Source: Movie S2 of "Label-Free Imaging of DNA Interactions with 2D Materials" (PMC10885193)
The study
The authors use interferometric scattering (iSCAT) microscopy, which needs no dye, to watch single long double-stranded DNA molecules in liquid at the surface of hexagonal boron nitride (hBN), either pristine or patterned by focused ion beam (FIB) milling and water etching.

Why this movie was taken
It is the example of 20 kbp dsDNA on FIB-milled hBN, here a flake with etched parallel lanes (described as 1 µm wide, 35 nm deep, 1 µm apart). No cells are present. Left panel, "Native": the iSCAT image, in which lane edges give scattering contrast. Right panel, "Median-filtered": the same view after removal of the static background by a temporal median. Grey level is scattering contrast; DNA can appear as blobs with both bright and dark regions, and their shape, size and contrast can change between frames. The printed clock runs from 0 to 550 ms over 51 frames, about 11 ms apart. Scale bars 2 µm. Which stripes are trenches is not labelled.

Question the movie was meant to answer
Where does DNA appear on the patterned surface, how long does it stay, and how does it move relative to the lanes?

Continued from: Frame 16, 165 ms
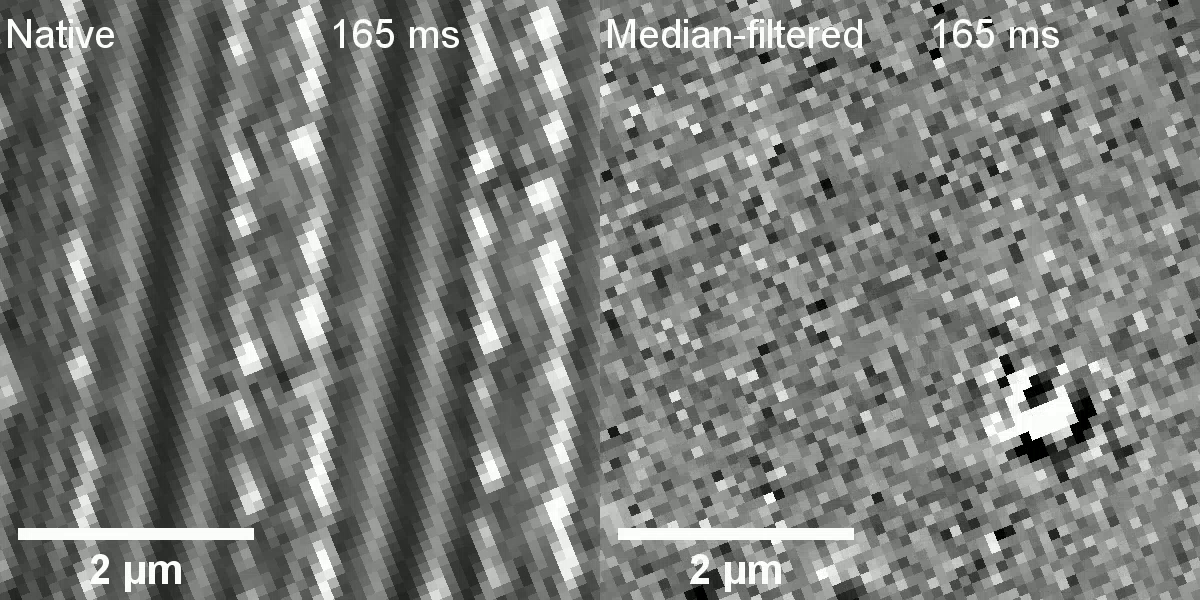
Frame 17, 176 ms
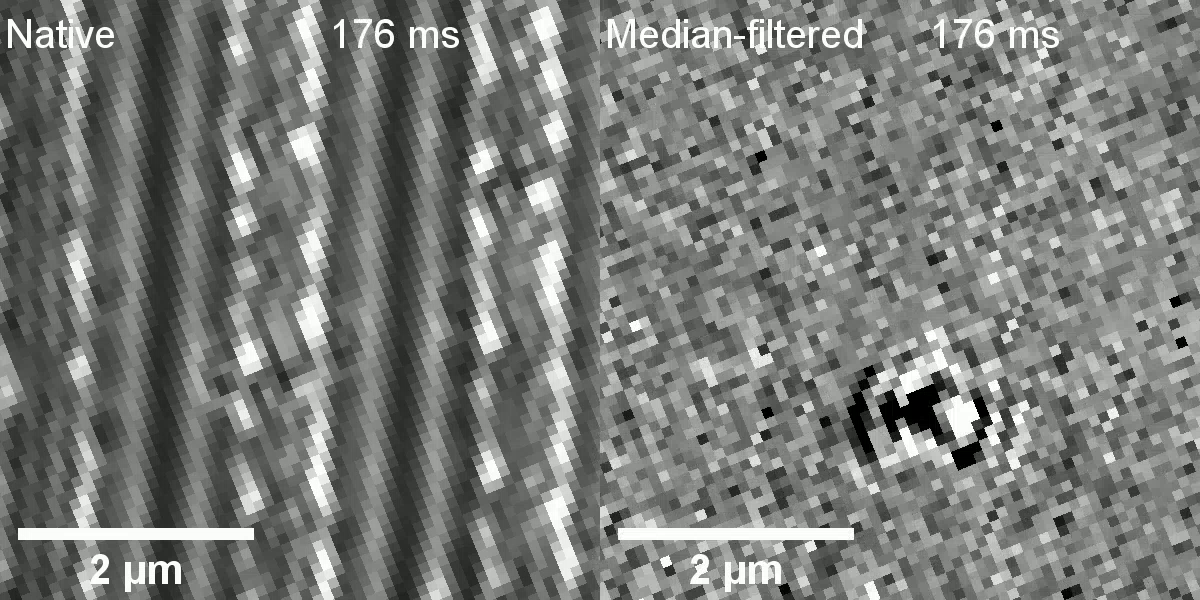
The DNA breaks out of its restricted wandering and spreads or jumps across the lane direction. Its overall pattern shifts about 0.9 µm in 11 ms and now straddles a beaded edge of the smooth stripe: a dark core lies on the edge, a bright lobe remains in the stripe, and a dark arc reaches into the region beyond. This makes the tight tethering considered at 165 ms less likely, though a long, slack tether or sudden release could still fit.

The shift is far beyond the roughly 0.2 µm expected from free diffusion. Even the bright lobe, if it is the same core, moved about 0.7 µm. A brief flow pulse could carry the coil this far, or segments could have extended across the edge, since the pattern widens from about 0.9 to 1.3 µm. Light scattered by the etched edge can also redistribute contrast and exaggerate both shift and spread. A second molecule arriving as the first dims is possible too. Contact with the edge does not yet show capture.

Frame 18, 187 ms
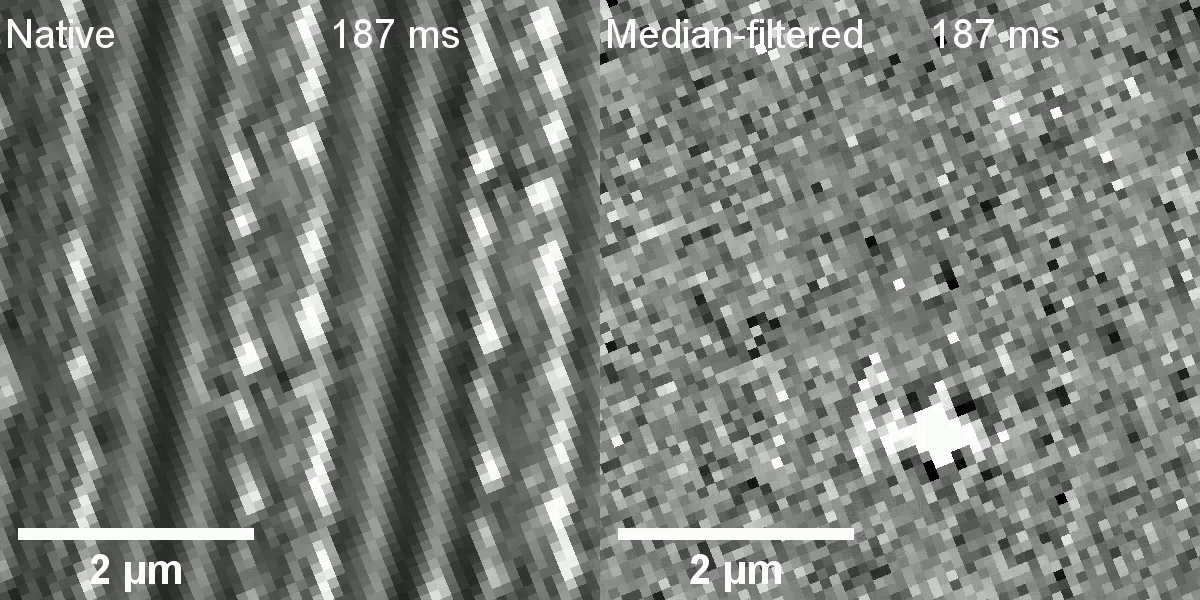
The DNA stays across the beaded edge it reached at 176 ms and probably changes height there rather than moving on. The dark core gives way to a strong bright one about 0.5 µm wide, only about 0.25 µm away. The lane-parallel arc beyond the edge also turns from dark to bright while staying nearly in place. Core and arc reversing together suggests one molecule whose scattering phase has shifted, as a rise or fall of roughly 100 nm could do. Light scattered by the etched walls probably helps shape the arc, so it need not be a stretched strand.

The pattern as a whole shifts only about 0.1 µm and narrows slightly, to about 1.1 µm. The large cross-lane jump therefore does not continue, which weakens sustained flow but leaves a brief pulse or reshaping possible. The bright core now lies mostly on the smooth-stripe side of the edge. Two frames here show lingering, not capture, since free diffusion would sometimes leave a coil this close after 11 ms.

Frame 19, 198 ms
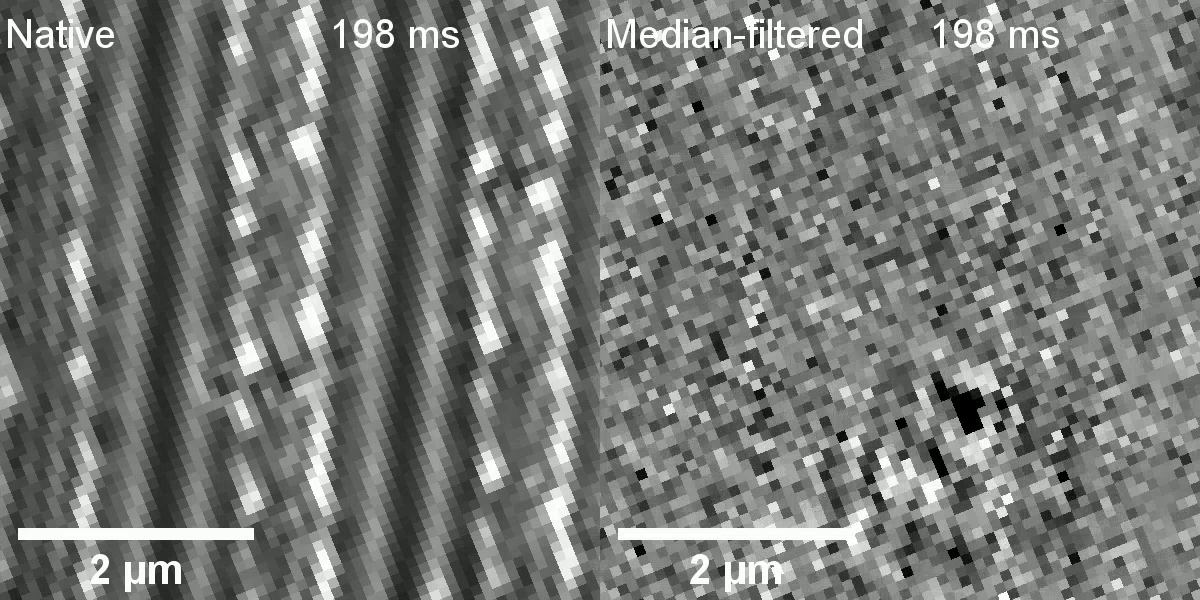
The DNA's main scattering mass moves back from the beaded edge into the smooth stripe, so its two frames at that edge were probably a brief visit rather than capture. The core shifts about 0.3 µm, partly across and partly along the lane, which free diffusion could produce in 11 ms. Its strong bright centre becomes a compact dark one with bright patches around it. The coil has probably changed height or rearranged again, although moving away from the edge could also alter the scattering phase.

The arc beyond the edge disappears, while a weaker, patchy bright cluster with a dark streak appears across the edge, about 0.75 µm from the core. The whole pattern now spans roughly 1.4 µm. A loosened coil could have left outlying segments there, but these are not anchored where the arc was, since the new cluster lies about 0.6 µm from it. No strand visibly joins the two signals, so a second molecule remains equally possible.

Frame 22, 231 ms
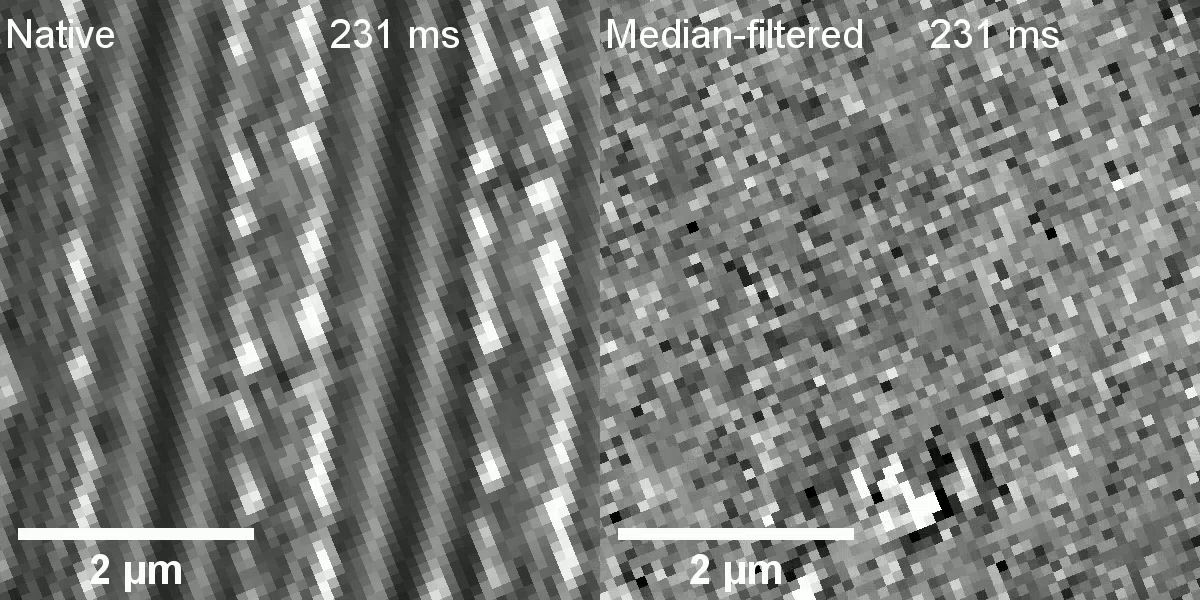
The DNA returns to the beaded edge, so the visit judged brief at 198 ms now looks more like loose, repeated contact. By 209 ms the dark core in the smooth stripe has gone, leaving a weaker bright patch just across the edge, about 0.2 µm from the earlier outlying cluster. One coil may have drawn its mass toward that part, or a first molecule left and a second stayed.

At 220 ms the signal strengthens into a compact lobe on the smooth-stripe side and a patchy arm beyond the edge. By 231 ms its brightest part lies on the edge, among bright and dark streaks along the lane. The span stays about 1.1–1.2 µm, as expected of a loosened coil straddling the step, though light scattered by the wall could produce the streaks.

If this is one molecule, its overall pattern has moved about 0.45 µm since 198 ms, mainly along the lane. Free diffusion predicts about 0.35 µm, so guidance by the edge is possible but not needed.

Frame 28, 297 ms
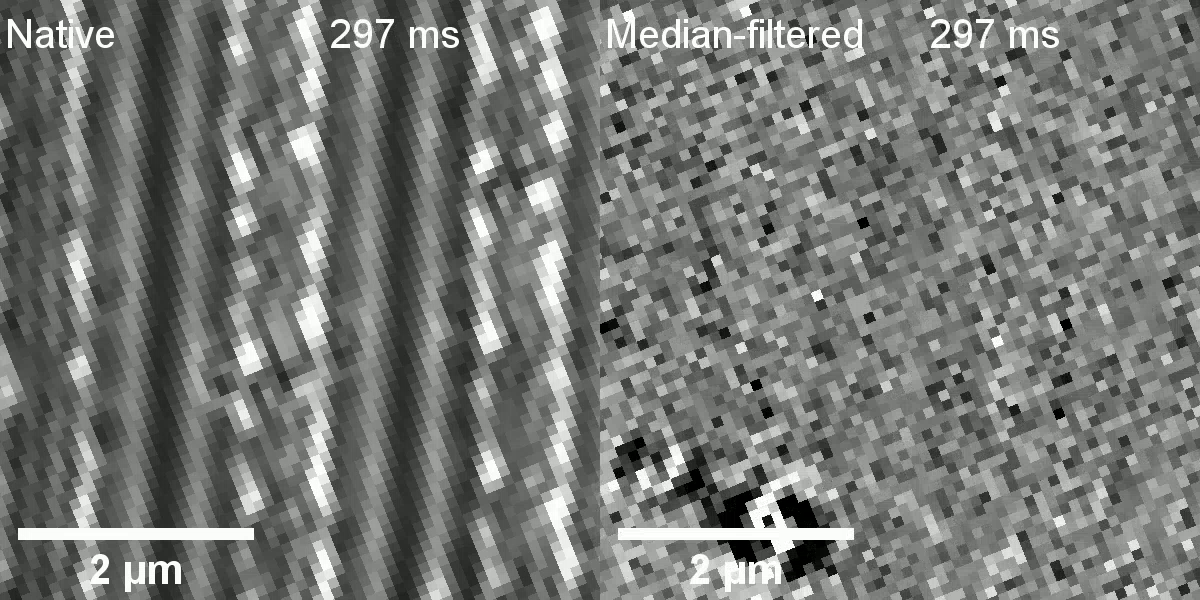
The DNA leaves the beaded edge and crosses the pattern, so the repeated contact described at 231 ms did not become capture. The signal is over the middle of the rough stripe, which is about 1 µm wide, by 253 ms, reaches its far edge by 264 ms, and is just inside the next smooth stripe by 275 ms. If this is one molecule, neither edge blocked it or turned it along the lane.

The net shift is about 1.2–1.3 µm in 66 ms, nearly all across the lanes, against roughly 0.5 µm for free diffusion. The cross-lane steps all share a direction, then shorten after 275 ms, so a brief drift may have added to thermal motion. A different molecule could also have entered: another bright patch sat at the field margin at 231 ms, in the very stripe where the main signal is found at 275 ms.

By 297 ms a bright core in a dark ring is accompanied by a patchy cluster about 1.1–1.3 µm away, near the next beaded edge, with dark patches between. Separate signal was already present at the field margin on that side at 253–264 ms, and patches lay beside the core at 286 ms. The cluster is therefore more likely a second molecule arriving than a part of this coil stretching out, although an extended coil could span the distance.

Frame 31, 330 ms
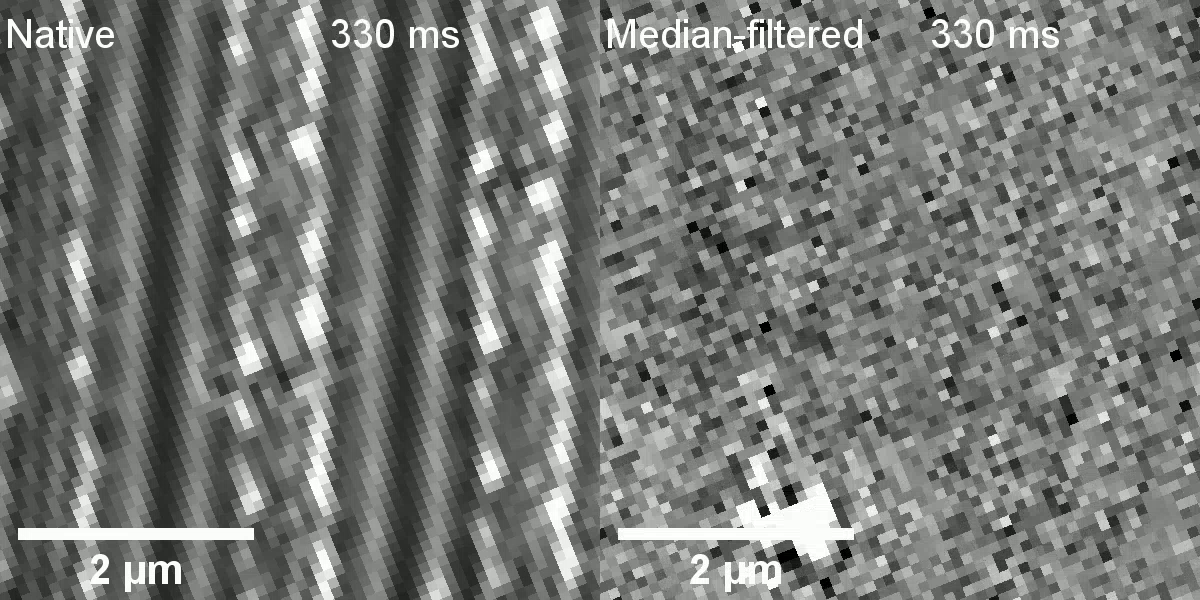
The DNA stays in the smooth stripe it entered after crossing the rough strip, changing shape and probably height without escaping. By 308 ms the core and ring give way to separated bright patches across the stripe. By 319 ms these become a weaker bright–dark pattern about 0.9 µm across, displaced roughly 0.4 µm along the lane. The main mass returns by 330 ms, ending only about 0.2 µm from its 297 ms position. Free diffusion would typically give 0.35 µm, so the earlier drift does not continue.

The outlying cluster persists at 308 ms and is gone by 319 ms. Because the main signal does not strengthen at that moment, a second molecule leaving is somewhat likelier than one coil retracting, although phase could hide added mass.

At 330 ms a strong bright patch has a fainter, broken arm running nearly 1 µm along the lane. Some segments may be stretched there, but interference from the lane structure could look similar. The patch lies close to the rough strip's edge, without evidence of capture.

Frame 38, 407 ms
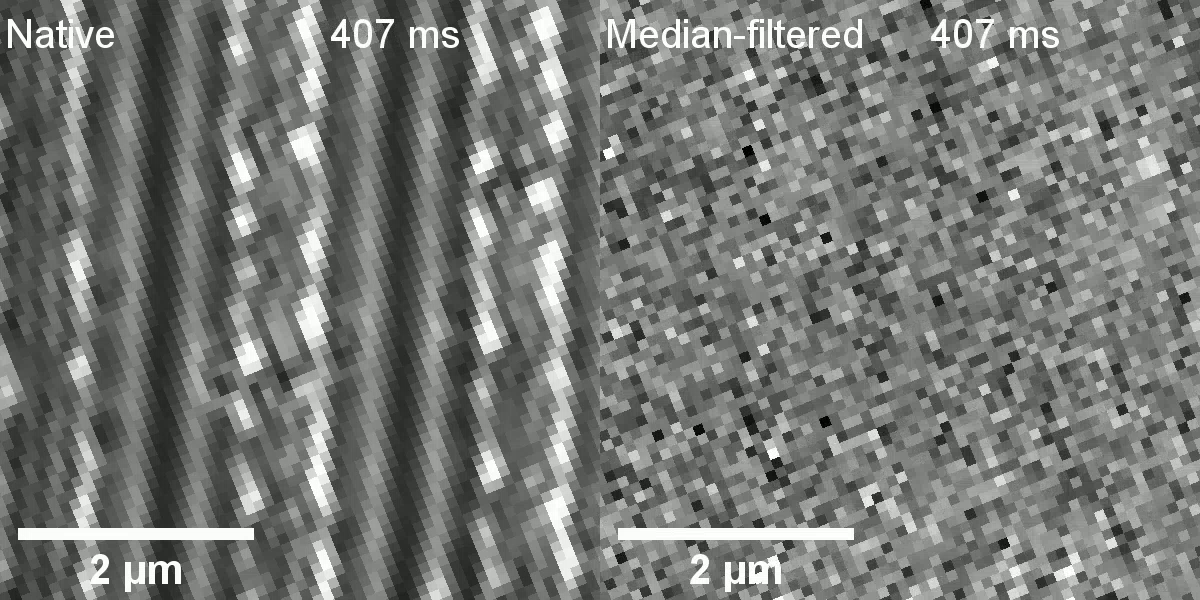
The DNA leaves the visible near-surface zone, so its roughly 350 ms of lingering ends without lasting capture in this field. By 341 ms its signal has shifted about 0.4–0.5 µm toward the rough stripe's edge and the field margin, and its bright core has turned dark, probably because height or position over the step changed again. At 352 ms patchy bright and dark signal remains, cut off by the margin; by 363 ms none is visible there.

The molecule could have slipped sideways out of view or risen into solution. Background removal is an unlikely cause, since DNA newly stuck here would occupy too few frames to become part of the median. Free diffusion in 350 ms gives only about 0.8 µm of height change, so this long stay does not demand binding, especially if several molecules contributed.

At 363 ms, as the main signal disappears, bright patches show on the next rough stripe at the same margin, about 2.6–3.1 µm away. They weaken at 374 ms, return in nearly the same place at 385 ms and are gone by 396 ms. That is too far for ordinary diffusion, so another molecule probably hovered there for 20–30 ms, rising and falling or rearranging. A small bright patch also touches the opposite margin at 363 and 396 ms. At 407 ms no clear DNA signal remains.

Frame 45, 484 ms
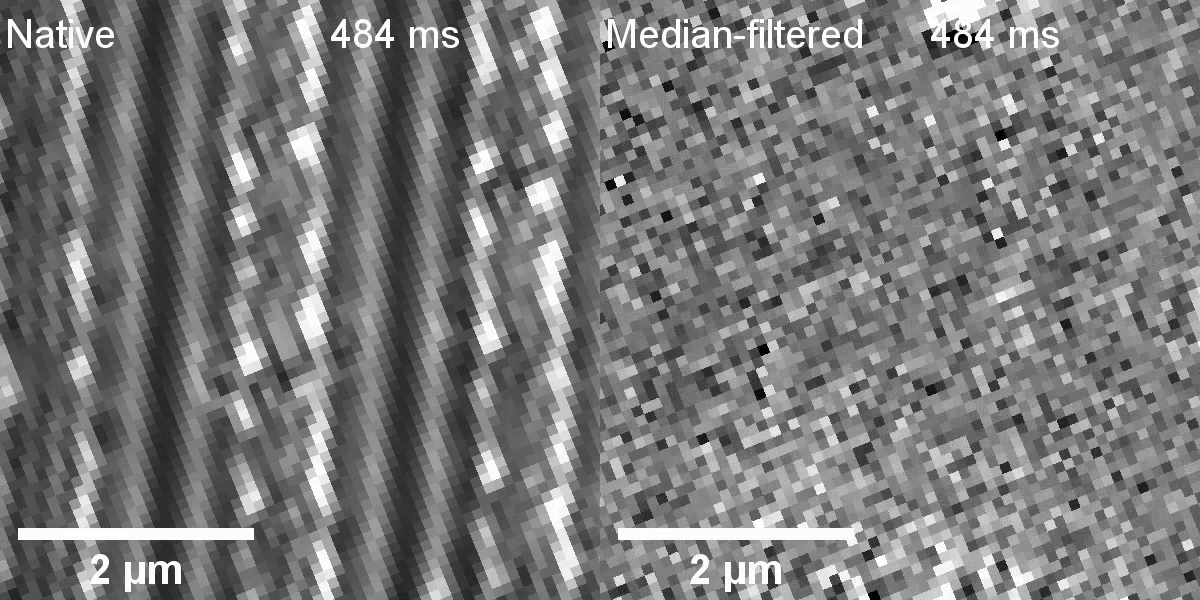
DNA is probably back near the hBN, and one molecule briefly moves fully into the field. From 407 ms the surface stays empty of clear DNA signal until about 429 ms. By 440 ms a dark patch shows at each of two opposite margins, one in a smooth stripe beside the rough stripe, the other on that rough stripe. They are nearly 5 µm apart, far wider than a relaxed coil, so two molecules are likelier than one stretched 6.8 µm chain. Either could be the earlier molecule returning, since its exit was not followed.

At 451 ms the smooth-stripe DNA lies about 0.6 µm inside the margin, strong and about 1 µm wide, with a bright core in a broad dark surround. It turns bright by 462 ms while starting back, mixes dark and bright at the margin at 473 ms and is bright there at 484 ms. It thus moves in and out along the stripe while reversing contrast, as a mobile coil changing height or shape would, rather than lying fixed.

The opposite margin grows into a patchy bright and dark scatter. By 473 ms it spans more than 1.5 µm, from the rough stripe across the smooth one, and is weaker and more diffuse by 484 ms. That is wide for one coil, so several molecules, or DNA farther from focus, may contribute. DNA thus revisits both surface types, and roughly 40 ms near the margin does not show binding.

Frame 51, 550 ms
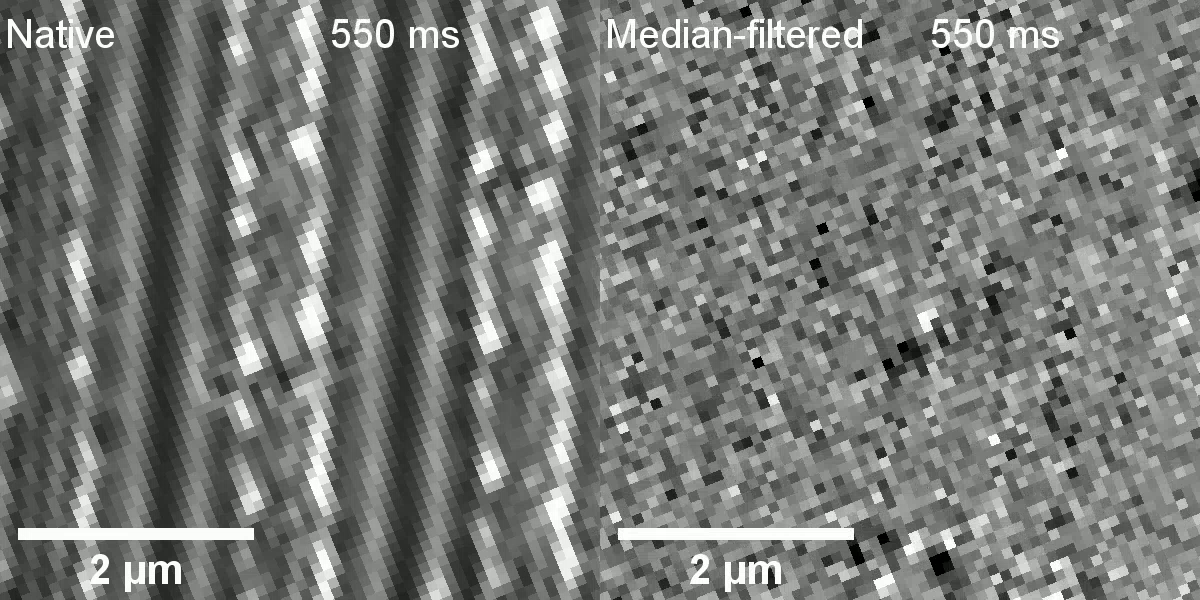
Several DNA molecules are now probably visiting the milled hBN together, and none is clearly captured before the movie ends. The smooth-stripe molecule moves about 0.6 µm further in from the margin to the beaded edge by 506 ms, and is on the neighbouring rough stripe, about 0.4 µm on, at 517 ms. By 528 ms only a weak dark patch remains, about 0.7 µm back at the edge of the smooth stripe. The molecule has probably crossed the edge and returned while rising or spreading, but signals this weak could come from different molecules.

At 517 ms a strong dark cluster about 0.7 µm across appears within the rough stripe. Nothing clear was there 11 ms earlier, so a coil probably descended from solution. It stays nearly in place at 528 ms, turns bright about 0.3 µm away at 539 ms, then weakens into a bright–dark pair about 0.8 µm away, by the opposite edge. That last step exceeds ordinary diffusion, so reshaping, brief flow or another molecule may contribute. At the far margin, scatter over 1 µm wide at 517 ms gives way to a compact, strong bright patch on a smooth stripe at 528 ms, then weaker scatter.

Three separated signals at 517 ms strengthen the several-molecule reading. Across the movie, DNA lingers on both surface types and crosses edges, without sustained guidance along the lanes; permanently fixed DNA would remain hidden by background removal.

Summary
Long DNA meets the milled hBN as a flexible coil that thermal motion keeps moving and reshaping. It scatters visibly when close to the surface, and its contrast also depends on height, segment arrangement and nearby lane walls. From 0 to 165 ms, one probable molecule wanders mostly within a smooth stripe, touching one beaded edge at 11–33 ms. Others visit meanwhile: at the field margin at 0–22 ms, near the main signal at 77–99 ms, and at another margin at 143–165 ms. The main signal straddles an edge at 176–187 ms, partly withdraws at 198 ms, and is back there by 231 ms. It then crosses the rough stripe, about 1 µm wide, enters the next smooth stripe by 275 ms, and leaves view between 352 and 363 ms. DNA shows at another margin at 363–385 ms. From 440 ms, signals return at opposite margins, one moving well into the field at 451 ms, and another appears within the rough stripe at 517 ms; only weak signals remain at 550 ms. Most steps suit free diffusion (median about 0.3 µm per 11 ms, including errors from the changing pattern), but two shifts near 1 µm (176 ms and 198–209 ms) and several of about 0.5 µm suggest brief flow, reshaping or a change of molecule.

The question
The movie answers partly. DNA appears on smooth stripes (0, 66, 165, 451 ms), at beaded edges (176, 231, 506 ms) and on the rough stripe (253, 517 ms). If the main signal is one molecule, it stays at least 352 ms; its arrival was not filmed and its identity is uncertain, because other molecules pass nearby. Edge visits last only tens of milliseconds. Motion goes both along and across lanes, with reversals, and the crossing from 231 to 275 ms shows that edges are not firm barriers, if one molecule made it. I see no sustained guidance or capture. Mobility does not exclude weak adsorption: short single-stranded DNA diffuses while bound to hBN and is held back by its step edges, but far more slowly than the signals here [PMC12177950]. With few molecules, unlabelled trenches and fixed DNA hidden by background removal, preference for trenches cannot be judged.

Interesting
First, the coil stays near one place while its contrast reverses (132 ms), and at 187 ms its core and arc reverse together. It could be bobbing vertically, perhaps on a slack tether. A companion movie of the study, with no visible lanes, shows similar reversals, so lane walls are not needed to produce them. I am moderately confident that height or shape changes, but not that a tether exists. Calibrated-height imaging with simultaneous fluorescence, using several DNA lengths, would test this.

Second, large cross-lane shifts (44, 176 ms) and the crossing at 242–275 ms exceed typical diffusion. Release from weak contacts, flow or molecule swaps could explain them; confidence in any one cause is low. The companion molecule also steps about 0.35 µm per 11 ms, so fast motion is not special to the lanes. Tracer beads, sparser two-colour DNA and faster imaging would separate the causes.

Third, the signal returns to an edge by 231 ms after partly withdrawing at 198 ms. Weak, reversible contacts with wall defects are possible, but chance return is equally plausible. In the study's salt comparison movie, DNA signals recur in deionised water but are hardly seen in 50 mM KCl, which hints that weak, charge-dependent attraction helps hold DNA near the surface. Many dwell times on the lanes, compared with diffusion simulations, unmilled hBN and varied salt, would show whether edges hold DNA.

